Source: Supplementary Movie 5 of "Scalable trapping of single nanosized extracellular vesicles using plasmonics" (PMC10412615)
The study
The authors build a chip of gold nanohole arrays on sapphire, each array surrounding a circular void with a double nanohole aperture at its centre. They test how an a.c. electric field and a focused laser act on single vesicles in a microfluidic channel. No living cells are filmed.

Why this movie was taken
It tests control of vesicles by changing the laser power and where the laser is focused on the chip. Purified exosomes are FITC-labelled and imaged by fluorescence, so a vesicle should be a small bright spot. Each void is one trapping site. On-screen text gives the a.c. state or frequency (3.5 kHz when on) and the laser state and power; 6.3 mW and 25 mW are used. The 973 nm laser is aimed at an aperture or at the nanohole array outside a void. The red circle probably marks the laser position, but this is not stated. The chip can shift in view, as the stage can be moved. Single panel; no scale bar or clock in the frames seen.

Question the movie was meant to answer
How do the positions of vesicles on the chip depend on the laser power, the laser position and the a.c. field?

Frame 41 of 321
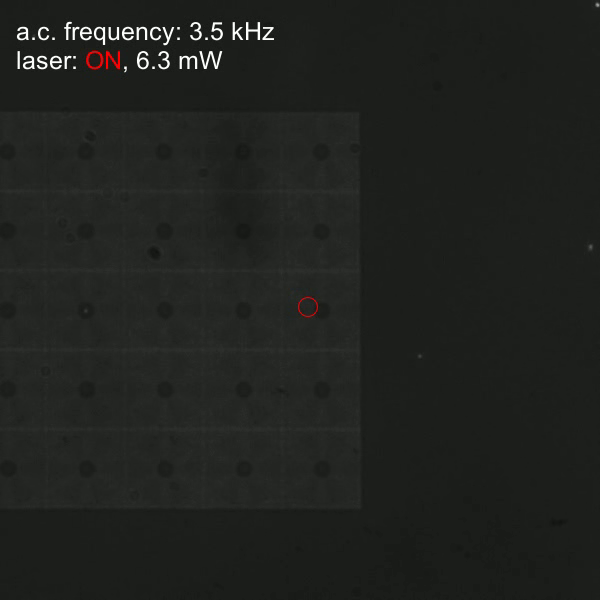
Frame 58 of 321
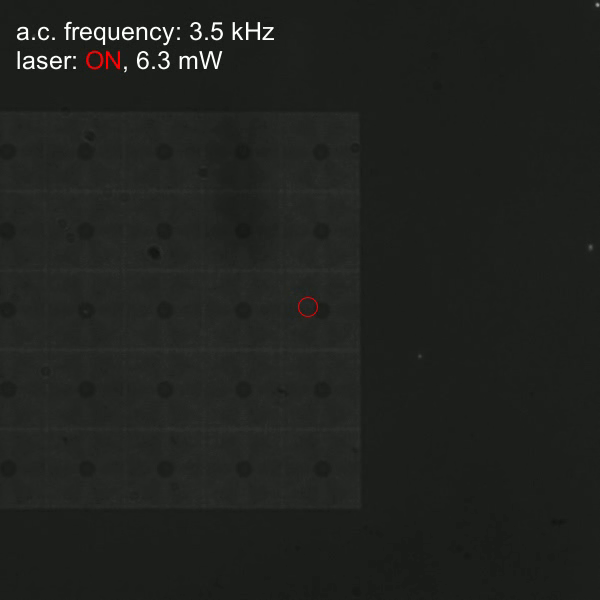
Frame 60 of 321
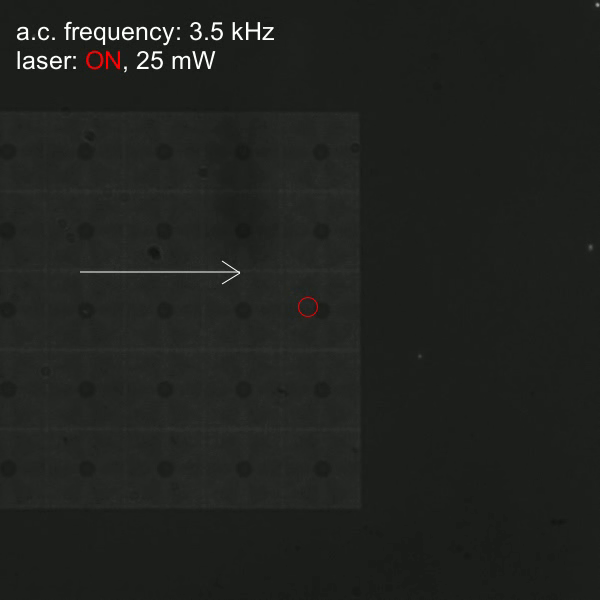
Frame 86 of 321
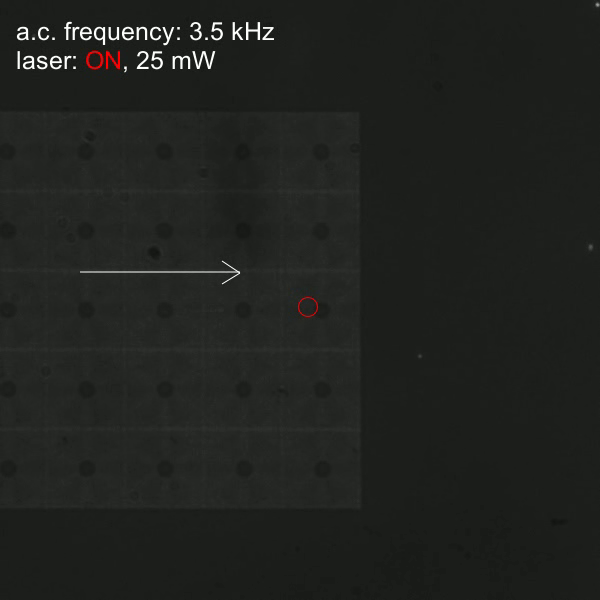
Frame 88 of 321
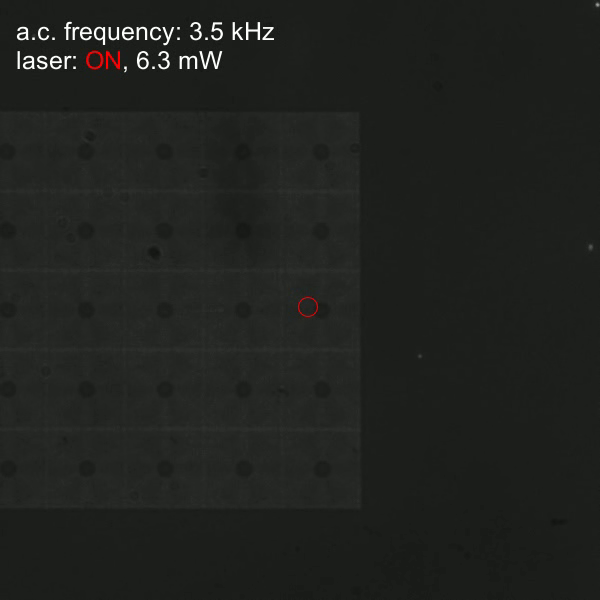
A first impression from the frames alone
Transport and flow trapping may not simply add: the exosome passes a void with no visible speed change, yet is captured at the next void within one exposure of the power drop. At 25 mW the exosome crosses a void without visible slowing, and it is slower there than later in the transit. If a.c. electro-osmotic inflow and laser-driven drag added linearly, it should speed up on entering the void and slow on leaving. Once power drops, its streak covers at least about a quarter of a void spacing and ends at the next void's centre in one fresh exposure, so the void's own pull may be comparable to the transport speed. That makes the missing modulation puzzling. The heated flow may weaken the local electro-osmotic flow, or lift the vesicle above the thin layer where trapping flow is strong. Coarse exposures, or leftover 25 mW drive within the capture exposure, could also explain it. This is one vesicle.

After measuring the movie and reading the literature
Missing speed change at trap is not established
One vesicle was swept past one trap and caught by the next, and its coarsely timed path can be explained by adding a laser-driven flow to weak trap inflows, so it gives no sound sign that the two flows interfere.

The reader proposed that laser-driven transport and void trapping do not simply add, because a vesicle crosses one void at 25 mW without changing speed yet is caught by the next within one exposure. What decides this, finer timing, a laser trigger and separate flow maps, is not in the movie. The case is one vesicle, one crossing and one capture.

The event is real. New images come every fourth file frame, so the transit is seven exposures. Leading edges, measured two ways, give steps of 7.5, 10.0, 12.8, 20.3, 25.3, 27.1 and 34.9 px toward the marked laser position. Nothing stalls at the crossed void, and that step is slower than the later one.

The missing modulation is not established. Inbound is slightly fast and outbound slightly slow, the additive sign, but by about 2 px, close to the bootstrap error of 1.0-1.5 px there. After release, a common inflow of 4.6 ± 1.3 px per exposure at every void, added to power-law drag, fits adequately for inflow widths of 14-20 px (chi2 3.0-5.2), and no inflow fits worse (17-18). Against my reading, inflow at the first void alone fits as well or better (0.6-1.8). Separate fits put the crossed void at about 3 ± 1.5 or 2 ± 2. The data therefore allow ordinary addition, and also allow a weaker crossed void.

The strong-pull half of the puzzle rests on timing. With the laser already down, capture would need some 24-40 px per exposure. If 25 mW persisted for about 0.4 of that exposure, simple addition with pulls of 3-6 px ends it at about 244, as seen. The short, dim streak before the void agrees. That timing is fitted; the on-screen label, an overlay, changes one frame before this image. Field-only Movie 1 suggests beads approach voids at rates differing several-fold, so a strong final pull would not itself prove non-addition.

Lift-off is not supported: the streak widens in the crossed void, but so does the newly trapped spot, and it does not dim. Height was not measured.

The paper reports the relocation in text and Fig. 5a and plots superimposed flows in Supplementary Fig. 3. Reviewers were told 25 mW was the lowest power seen to remove a particle, fitting a slow release. Fig. 4 does not show the transport.

Conclusion: ordinary addition, coarsely sampled, is the likeliest account, about 75%. Heating that weakens the trap stays possible, about 10%, on one vesicle. No opened movie repeats the event.

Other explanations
1. Heated flow weakens the void's inflow near the laser (non-additive), about 10%. For: the first-void-only fit; crossed void about 3 against first void about 8 px at width 14; laser-off capture inside one exposure would need about 24-40 px. Against: errors overlap zero and the common value; slow release may be laser ramp-up; capture strength depends on unknown timing. Cause untested.
2. Vesicle lifted above the trapping layer, about 6%. For: streak wider in the crossed void (sigma 1.67 ± 0.12 against about 1.2). Against: the newly trapped spot is equally wide (1.68 ± 0.10), and the crossing streak is not dimmed (631 against 438-516). Height unmeasured.
3. Laser already down and a strong void pull did the capture, with pull varying by void or height, about 9%. For: in field-only Movie 1 some beads appear to cover 0.2-0.3 void spacing per image, others about 0.035. Against: beads, another chip, unmatched image times, and fast cases may be mislinked.
4. Slow start is only laser ramp-up, with no visible void pull anywhere: cannot be excluded for the first exposures. Positions after release fit worse without any pull, but a long ramp was not modelled.
5. Within-streak brightness as a speed record: rejected, since streaks over open film also brighten toward the front.

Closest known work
Nearest: PMC10412615 (opened passages and figures): the same relocation, plus a simulation of the summed flows. Left over: only a rough one-vesicle speed trace past a void, which shows no new effect.
PMC6444741 (opened, passages): electrothermal trap inflow against an imposed drive sets escape; no fixed a.c. electro-osmotic voids in passages read.
PMC13002945 (opened, passages): a.c. electro-osmotic stagnation-zone traps; no laser-driven hand-off in passages read.
PMC10382587 (opened, passages): radial speeds toward a laser-heated metasurface; no trap array in passages read.
PMC9786868 (abstract only): simulated electrothermal vortex forces.

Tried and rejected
Trailing edges as positions: less reliable than leading edges in short streaks. Within-streak brightness as a speed record: rejected. Width and flux as a height test: no support for lift. First search for other movers was swamped by the drawn arrow; repeated with overlays masked, it finds the tracked vesicle in every image and nothing else. Movie 4 residuals were dominated by the circle overlay and not used. Movie 3 views showed only apparently static spots. Void-specific pulls: not separable with six or seven positions.

